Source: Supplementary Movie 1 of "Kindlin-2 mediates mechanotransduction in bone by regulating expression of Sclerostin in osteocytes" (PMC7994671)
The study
The authors delete Kindlin-2, a scaffold protein of integrin-based focal adhesions, in mouse osteocytes and in the osteocyte-like cell line MLO-Y4, and test what it does in cell adhesion, the cytoskeleton and the response of bone to mechanical load.

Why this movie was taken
It is part of the cell culture work comparing the behaviour of freshly seeded MLO-Y4 cells with and without Kindlin-2. Two panels are stacked: wild-type (WT) on top, CRISPR-Cas9 Kindlin-2 knockout (Kindlin-2 KO) below, with a single cell centred in each. The cells were seeded on uncoated glass-bottom dishes. The images are greyscale and look like transmitted light; no fluorescent marker is indicated. Live imaging was done on a Nikon A1R microscope with a 40x objective, one frame every 5 s. The printed clock runs from 00:00 to 30:00 min, covering the first 30 min after seeding. Scale bars 10 µm.

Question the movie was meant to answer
How do the shape and outline of a WT and a Kindlin-2 KO cell compare over the first 30 min after seeding?

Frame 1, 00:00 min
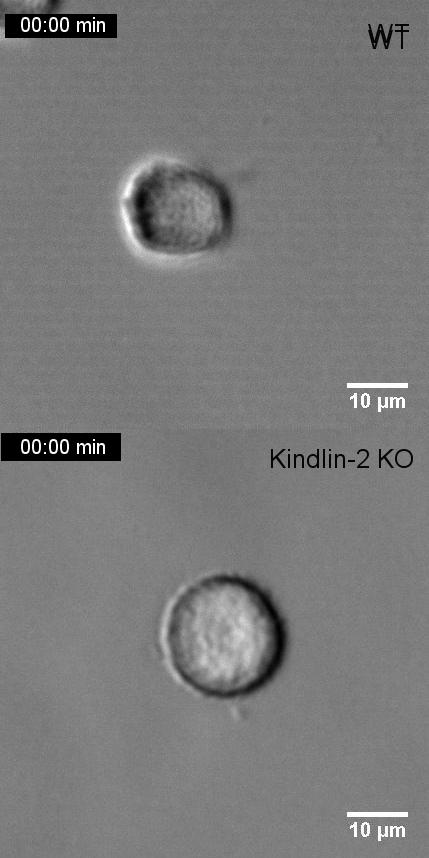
These are osteocyte-like MLO-Y4 cells just after seeding, and the experiment asks how they turn from suspended spheres into attached, spread cells. In suspension, a contractile actomyosin cortex keeps a cell round. On contact, integrins bind ligand; on uncoated glass this is probably matrix protein adsorbed from the medium or secreted by the cell. In fibroblasts, talin and kindlin are both needed to activate β1 integrins, and Kindlin-2 also recruits paxillin and ILK, linking adhesion to FAK, Rac1 and Arp2/3-driven protrusion (PMC4749545). Protrusions can then push out and new adhesions hold them. Without Kindlin-2, contact should be converted poorly into stable spreading, and the paired cells test this.

At time zero both cells are still rounded, with no flat lamella around either. The WT cell, about 17 µm across, already departs from a circle, with flattened sides, a small point in its margin and, on the opposite side, one faint, blurred extension, perhaps early cortical activity or first contact. The knockout cell, about 19 µm across, is nearly a perfect disc, as expected where cortical tension dominates; the tiny speck beside it is separated from the rim and is probably a particle. The thicker halo around the WT cell may reflect focal height, so this single frame cannot establish a difference in adhesion.

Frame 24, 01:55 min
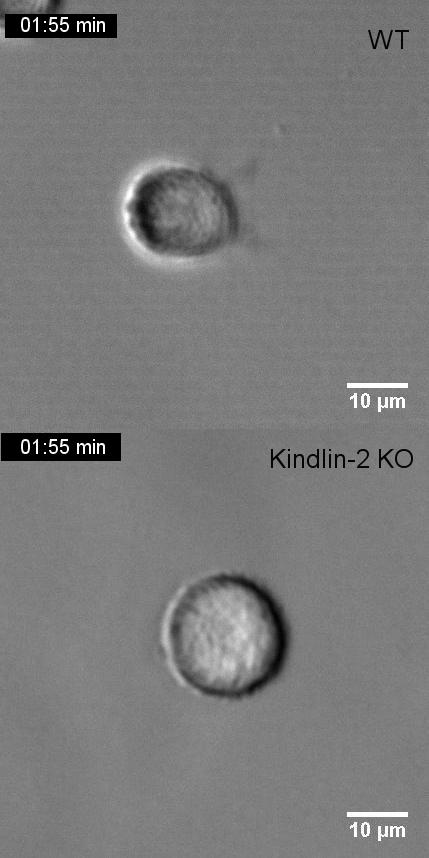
The WT cell is probably starting to probe its surroundings on one side, while the knockout cell stays governed by cortical tension. From the WT margin opposite the small point, faint, blurred extensions reach a few micrometres outward: one was already there at time zero, and a second becomes clear at about one minute. They shift and change in contrast but keep returning to the same side, where the cell edge has advanced by only about 1 µm. They are probably filopodia or thin actin-driven sheets lying outside the focal plane. In other cells, such protrusions carry integrins to the substrate, where talin and Kindlin-2 can stabilise binding, but anchorage is not visible here.

The knockout cell keeps its size and circular outline, with only fine irregularities at its rim. The speck beside it slides past by more than 2 µm in 10 s and is gone by 15 s, so it was a drifting particle and not a protrusion. Neither cell has spread, and two minutes is too early to attribute the difference to Kindlin-2.

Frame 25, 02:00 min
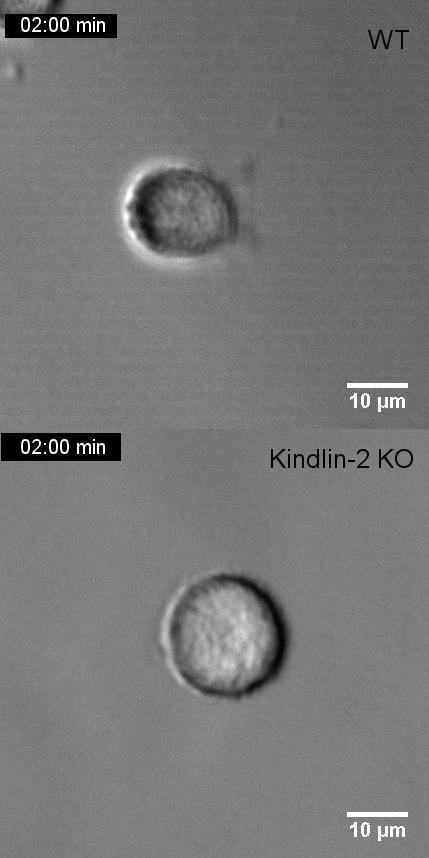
Neither cell visibly changed its state of attachment in these five seconds: the WT cell keeps its slightly flattened outline and the knockout cell its near-circular one, with no lamella around either. That is expected, since a spreading edge typically advances by micrometres per minute at most, so one frame interval would move it by only a fraction of a micrometre.

The faint extensions beside the WT cell stay on the same side. The farther one now looks shorter and more compact, but the background shading in the WT panel also shifted, so this is not good evidence of retraction. A clear gap still separates it from the cell margin. It could be the tip of a filopodium whose shaft lies out of focus, but a loose particle near the cell is also possible, so my earlier reading of it as a protrusion should be held more loosely. Nothing here yet tests Kindlin-2's role.

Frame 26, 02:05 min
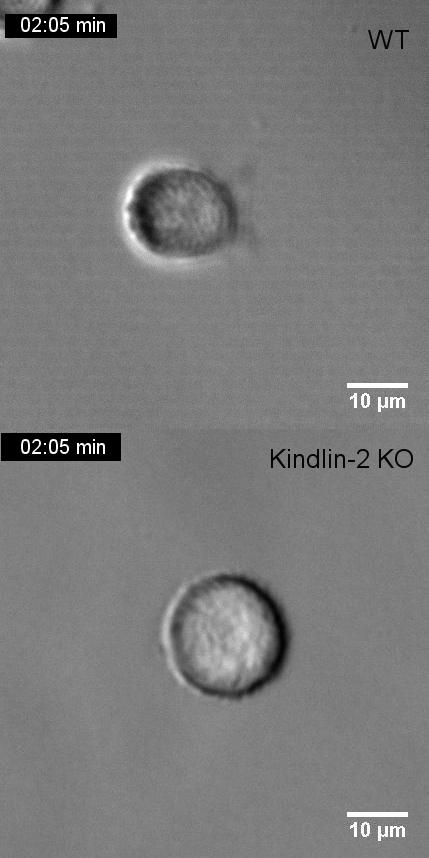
Both cells remain in the rounded state, with cortical tension still setting their shape: the WT margin holds its position and the knockout cell keeps its near-circular outline, with no lamella around either.

The only hint of activity is on the WT side that already carried the faint extensions. The one nearer the cell's flattened edge now looks a little darker and broader, appears to meet the margin and reaches roughly 3 to 4 µm outward. That continuity fits a cell-borne protrusion, probably a filopodium or small actin sheet at a different height from the cell's mid-plane, better than it fits loose debris. The farther one has faded to a diffuse smudge and still shows no link to the cell, so its identity stays open. The WT background brightened over the same five seconds, and these structures have fluctuated before, so I would not call this growth of one and retraction of the other. Neither anchorage nor a Kindlin-2 effect can be read from it.

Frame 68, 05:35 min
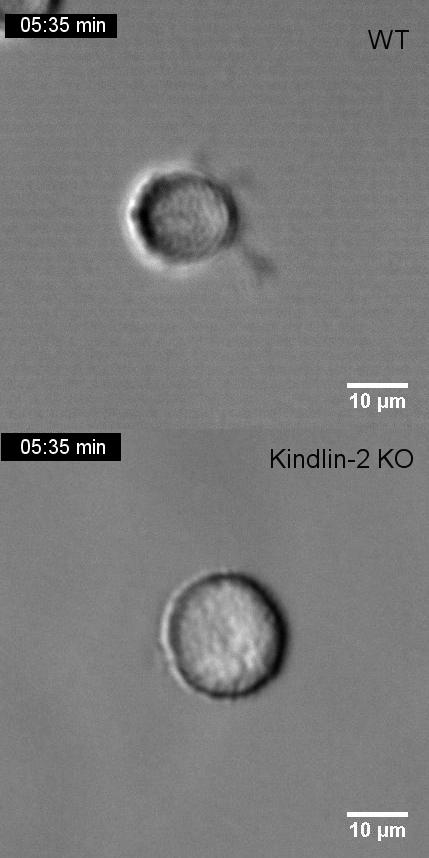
The WT cell now builds sustained protrusions before its body spreads. The extension nearest its flattened edge stayed short and faint until about 03:15, lengthened by 03:50 and, by 05:00, had become a distinct shaft with a broadened tip. It now reaches about 8 µm and remains continuous with the margin. The body is still about 17 µm across and has not retreated, so outward growth fits better than a tether left behind. Actin polymerisation probably drives it, with the wider tip perhaps a small sheet; its blur suggests that it lies below the cell's mid-plane, near the glass. Its persistence hints at integrin-supported anchorage, but adhesion is not visible.

Two finer extensions rise elsewhere on the WT margin. One links the earlier farther smudge to the cell by 04:25, so a protrusion now seems likelier than debris.

The knockout cell stays about 19 µm across and nearly round, without comparable processes. This fits poor stabilisation of protrusions without Kindlin-2, but one cell pair cannot exclude differences in contact timing or focus.

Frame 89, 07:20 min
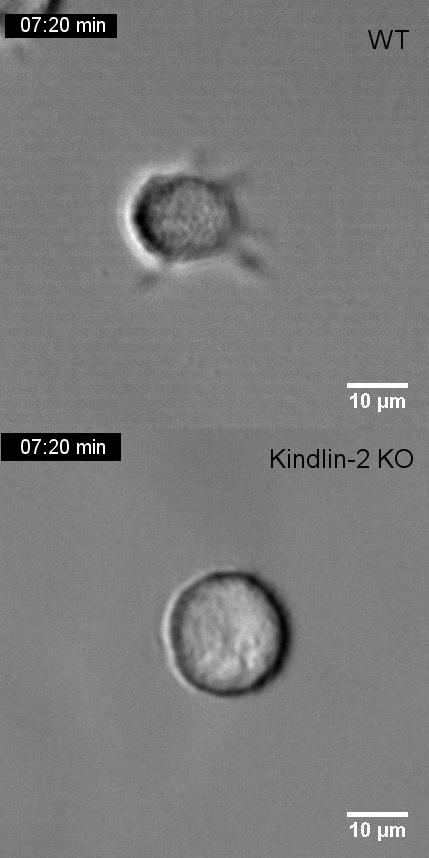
The WT cell is moving from one-sided probing to protruding around much of its margin, as its body starts to lose its spherical form. The main process stayed extended until about 06:10, then shortened and thickened to roughly 7 µm while remaining continuous with the cell. A new process appeared on the opposite lower flank by 07:00 and was distinct by 07:20, when a finer one also emerged beside the main process. The margin now draws into corners at some process bases, and its once-sharp rim has softened.

Actin assembly probably drives the new processes. Myosin pulling on integrin-anchored processes could explain both the shortening and the corners, although partial retraction or a focus change could contribute. The body remains about 17–18 µm wide, so this is not yet full spreading.

The knockout cell keeps its smooth, near-circular outline without sustained processes, but it has widened evenly by about 0.5 µm since seeding. That could be slight settling or flattening onto the glass, swelling or a focus shift. The widening contrast in outline fits Kindlin-2-dependent stabilisation of protrusions, but it is still one cell per genotype.

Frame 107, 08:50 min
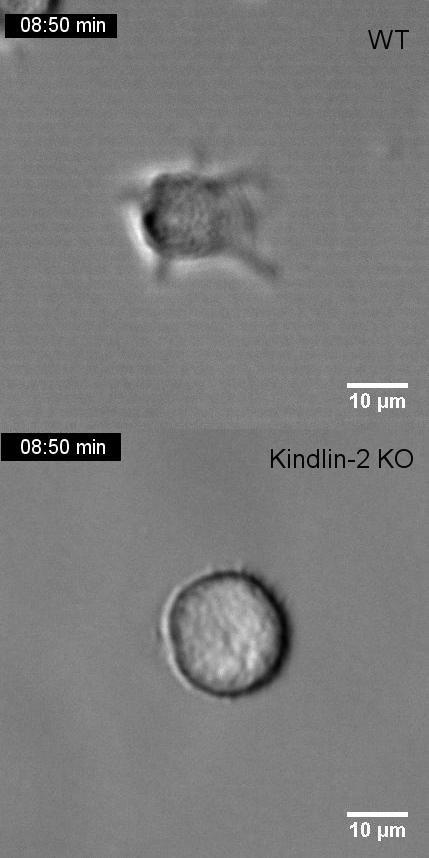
The WT cell has moved from isolated processes to its first sheet-like spreading. Between the main process and its neighbour on the same side, a thin sheet appears at about 07:50 and widens to roughly 4–5 µm beyond the dense body by 08:50, bridging the two. This is probably a lamellipodium, with Arp2/3-branched actin filling the gap between processes that may serve as anchors. Both flanking processes lengthen, so the earlier shortening of the main one was temporary.

The opposite margin draws in by about 1.5 µm and the dense body becomes squarer and narrower, consistent with contractile pull toward the sheet and flattening of the cell. The lower process on that side swings its tip by a few micrometres, so its end is probably not firmly anchored; a new process emerges above it by 08:35.

The knockout cell stays round at about 19 µm, but tiny spikes, about 1 µm long, become clearer on its rim. It may therefore still make actin protrusions but not extend or stabilise them.

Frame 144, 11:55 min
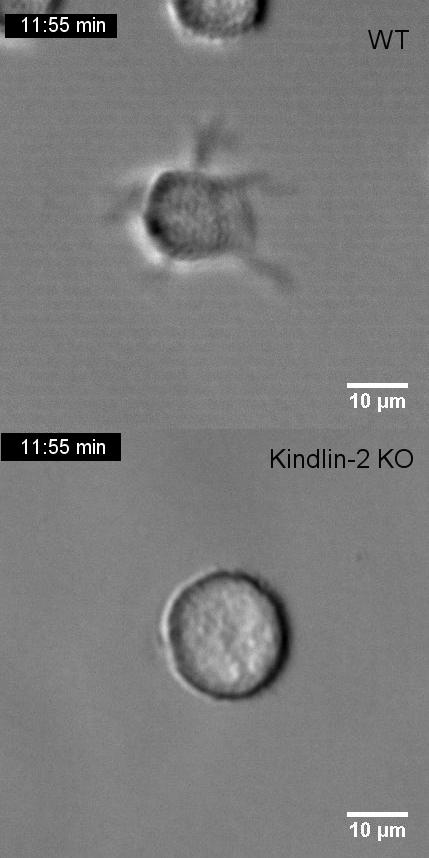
The WT cell holds its first sheet without widening it and puts its growth into processes. The process on the margin between the sheet side and the opposite flank lengthens from about 5 to 8 µm, and its tip fans and splits by 11:25; the main process gains about 3 µm. Actin assembly probably drives both. The sheet's edge barely advances, perhaps because assembly is balanced by retrograde flow or contraction. The neighbouring process forks near 09:50, then swings sideways, so its tip is not firmly fixed.

Opposite the sheet, the processes fade by about 10:55 and the corners round up, suggesting released tension there. Fainter, blurred extensions then reach out to about 6 µm, either regrown or lying nearer the glass below focus.

The knockout cell stays round at about 19 µm, and its rim spikes and a small bump do not develop into processes. It also holds its position while particles drift past, so it may have weak contact with the glass; what it lacks is spreading.

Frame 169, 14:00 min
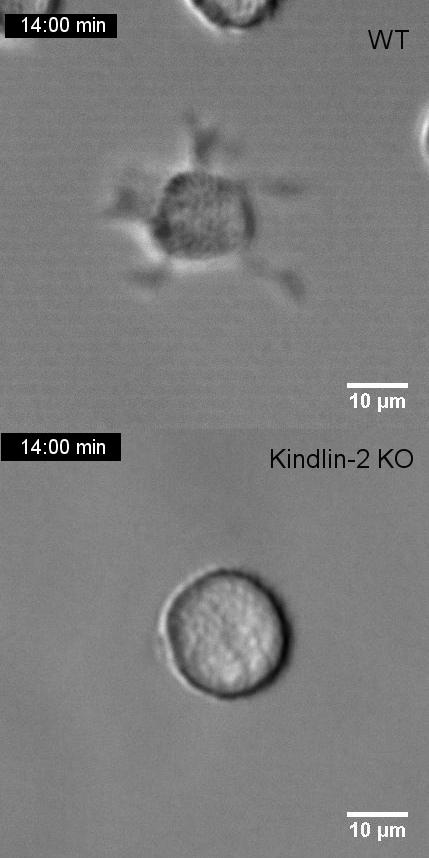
The WT cell now extends on nearly all sides, with most new growth opposite the first sheet, while its body moves into that sheet. Opposite the sheet, the faint extension thickens into a triangle by 12:35, fluctuates, then opens by 14:00 into a fan with a pointed tip about 8 µm from the body. The lower process on that flank also becomes distinct from about 13:00. Actin assembly probably widens the fan from a narrow leading process. The main process pushes its tip out by about 2 µm and broadens it while its shaft thins; a fine branch rises from the split-tipped process at 14:00.

The first sheet's outer edge stays put and darkens into a taut-looking line, but the gap behind it closes: granular cell body fills the former sheet, and the opposite body margin draws in by about 1 µm. Contraction toward a peripherally held edge would explain this, with thickening of the sheet a possible contributor. Neighbouring rounded cells rock by several micrometres while this cell's periphery holds its place, so it is probably anchored, although individual adhesions remain invisible.

The knockout cell stays round at about 19–20 µm; its small rim bump never becomes a process. It also stays in place, so its clearest deficit remains protrusion and spreading rather than loss of all contact.

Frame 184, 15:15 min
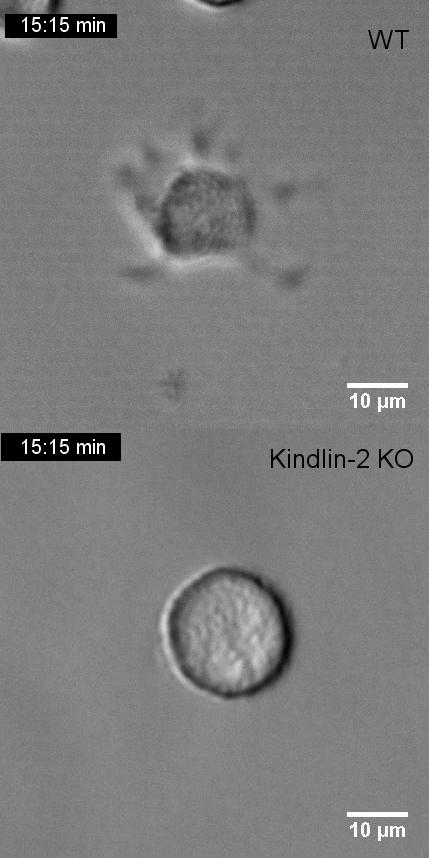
The WT cell turns over protrusions rather than steadily gaining area. Opposite the first sheet, the new fan loses its pointed outward tip by 14:25 and folds back and sideways toward the body by 14:40. By 15:15 the same stretch of margin carries separate short, finger-like processes reaching about 6 µm. The fan therefore did not last as a sheet: its leading edge was probably poorly anchored, so retrograde flow or contraction pulled it back before actin assembly pushed out again, though lifting out of focus could contribute. The body margin behind it has withdrawn by about another 1 µm. The lower process on that flank persists, which suggests firmer attachment there.

On the first-sheet side, the main process draws in and compacts its tip, then swings it by 2–3 µm, while its neighbour extends a fine thread about 4 µm farther. The edge between them stays where the sheet stopped.

The knockout cell remains round at about 19–20 µm; a faint wisp that touches its edge at 14:10 is gone 5 s later and is probably passing debris.

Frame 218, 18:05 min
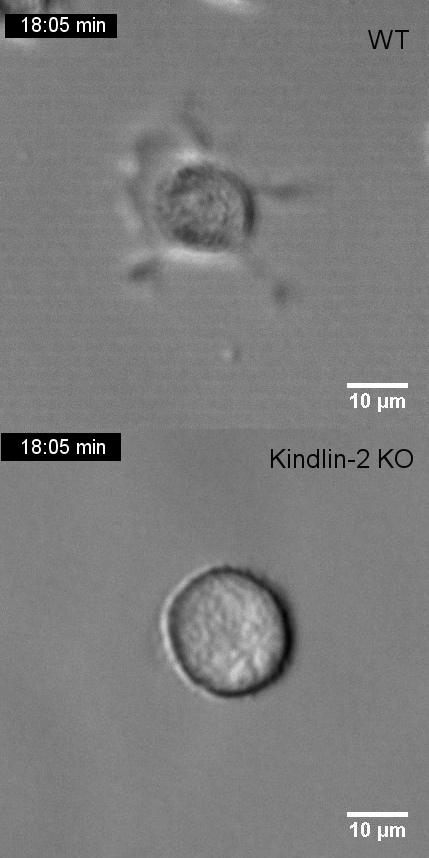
The WT cell now rebuilds a sheet opposite the first one, where the earlier fan had folded back. Between 15:45 and 16:10 a faint arc links the short finger-like processes, and by 18:05 a lobed sheet extends about 5 µm beyond the dense body, which grades into it on that flank. Actin assembly probably fills in between the fingers, though some widening could reflect focus.

On the other side, the first sheet's edge has not retracted. It still lies within about half a micrometre of where it stopped at 08:50, but it is now a smoothly curved margin of the body itself. The body has thus occupied the first sheet, as expected if the front there is held while contraction or cytoplasmic flow moves the bulk of the cell toward it, leaving room for the new sheet behind. The main process lengthens around 16:10, then compacts and swings its tip, while the split-tipped process becomes a longer slanted shaft. The lower process on the new sheet's flank keeps its place, consistent with firmer attachment.

The knockout cell stays round, without a sheet or sustained processes. Its diameter has crept up evenly from about 18.5 to nearly 20 µm since seeding, which may be slow flattening but could also be swelling or a focal shift.

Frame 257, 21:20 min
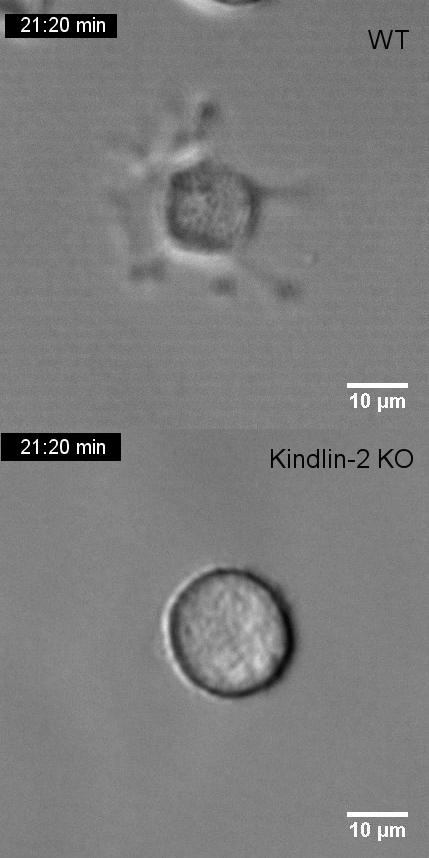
The WT cell keeps its new sheet while its dense body pulls away from it, from about 17 to 15 µm wide and squarer. The body margin, which had graded into the sheet, sharpens and draws in by about 2 µm by 18:40. The outer sheet edge then moves out by roughly 1–2 µm and loses its lobes, forming a thin band above the persistent lower process. Myosin contraction pulling against an anchored periphery would explain this, although a shift of the body's focal height could contribute.

The split-tipped process branches again from 19:10, then gathers into one dense tip by 21:20 as fine fingers spread beside it. The processes on the first-sheet side remodel their tips but persist. A dark spot between the lower processes is not a new protrusion: it is probably a particle that drifted in from 18:40 and slowed near the cell.

The knockout cell remains round at about 20 µm, with no lasting processes, so rounding persists well after the WT cell began remodelling.

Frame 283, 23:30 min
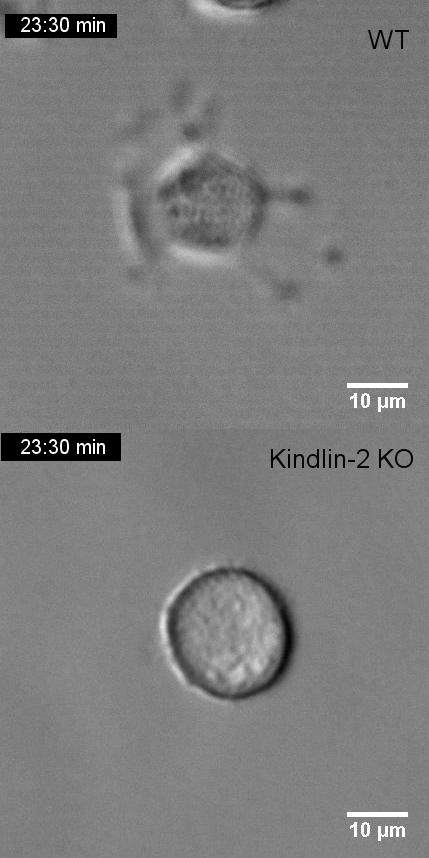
The WT cell first pushes its newer sheet farther out and then loses it within a minute, the sheet folding back toward the body as one raised edge. Lobes and short fingers on this flank advance by about 4 µm until about 22:30, to some 10–11 µm from the dense body. A thick patch then forms by 22:45 and the edge sweeps inward by about 5 µm in 40 s, roughly 8 µm per minute, leaving by 23:10 a smooth, sharply contrasted arc about 14 µm long. This looks like a ruffle produced by retraction: the front was probably poorly attached, so retrograde flow and contraction folded it up and back, while the corner process below kept its position. The arc continues inward more slowly to 23:30, when it lies about 4 µm from the body.

As the sheet collapses, the facing body margin loses its dense rim and the body widens from about 15 to 17 µm. Release of tension and return of sheet material could both contribute, and the earlier contraction was temporary.

The split-tipped process folds to a slanted rod, then forks again from a compact node near the body. On the first-sheet side, one process compacts its tip while the other holds its tip in place, consistent with anchorage. The dark spot drifts past it and away, confirming a loose particle.

The knockout cell stays round at about 20 µm without processes.

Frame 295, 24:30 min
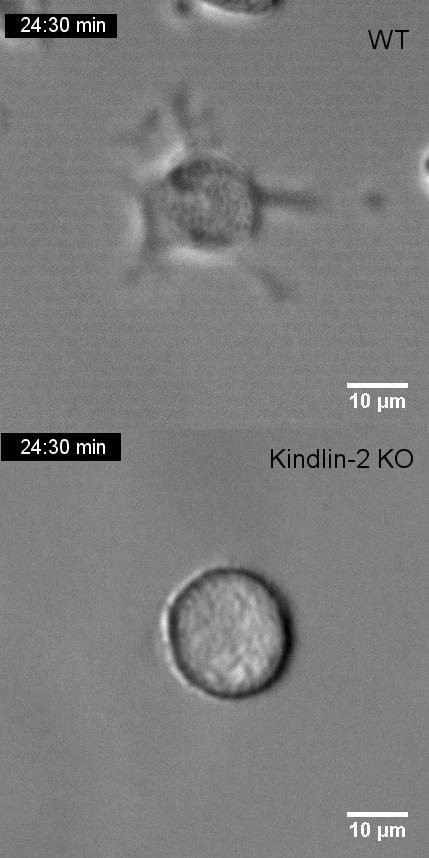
The WT cell pulls its raised sheet edge taut between two corner processes. At 23:30 this edge was a smooth, outward-bowed arc; by about 24:10 it curves inward, and its middle has moved roughly 1–2 µm toward the body, while the lower corner process becomes clearer and forks. In other spreading cells, such concave edges form where contractile actomyosin spans anchored points, which probably applies here. The gap between edge and body fills with grey, sheet-like material, while the dense body narrows from about 17 to 15 µm; flattening into the sheet could explain both, though a focus shift could contribute.

On the first-sheet side, one process extends its compact tip by about 2–3 µm, forks it by 24:10, then draws it into a straight rod by 24:30. Its neighbour spreads its tip into a small fan with its position nearly unchanged, consistent with anchorage. The split-tipped process stretches its compact node into a slender shaft.

The knockout cell stays round at about 20 µm, without sustained processes.

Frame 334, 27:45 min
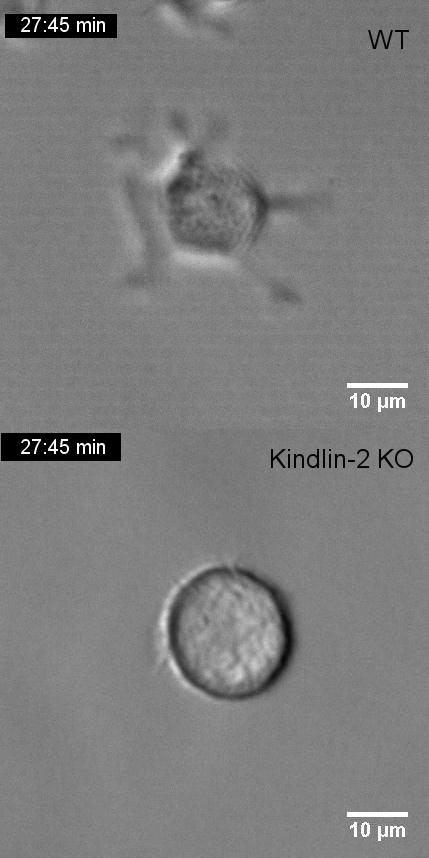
The WT cell pulls its body into a polygon held between peripheral processes, as expected when actomyosin tension meets anchored points. Until about 26:40 the body grades into the newer sheet and is about 18 µm wide. By 27:45 its margin there has drawn back by roughly 2 µm and sharpened, while the sheet's outer edge stays out as a band between its corner processes. That suggests attachment of the periphery, though focus may exaggerate the gap.

The split-tipped process folds by 25:35 into a dense node that merges with a body corner, leaving faint tips beyond, probably a partial retraction. On the first-sheet side, one process shortens around 26:10, then extends a thin tip to about 11 µm from a cone-shaped base; its neighbour keeps its tip in place, again consistent with anchorage.

The knockout cell stays round at about 20 µm, but hair-like spikes of up to 2 µm become clearer by 27:10. Their likely actin cores suggest that initiating protrusions is less impaired than enlarging or stabilising them.

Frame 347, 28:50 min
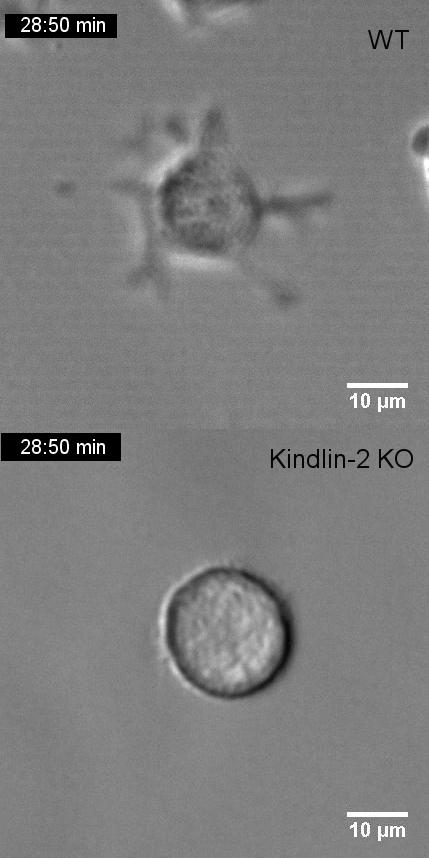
The WT cell shifts its body about 1 µm toward the newer sheet while its processes hold the periphery, as expected if contractile tension is being redistributed between anchored points. The sheet's outer band bows inward by roughly 2 µm, closing the gap from both sides, as its two corner processes become sharper; the lower one forks by 28:50. The dense node at the body corner softens and the body loses some of its angularity, so the polygon was a transient balance of forces.

On the first-sheet side, the long process bends its tip by 28:05, then straightens into a thicker, denser rod still about 11 µm long, probably by gaining actin, although focus could contribute. Its neighbour loosens its tip and compacts it again almost in place, consistent with anchorage. Beside the node, another process thickens into a cone joined to the body.

The knockout cell stays round at about 20 µm; its spikes become less distinct and none enlarges.

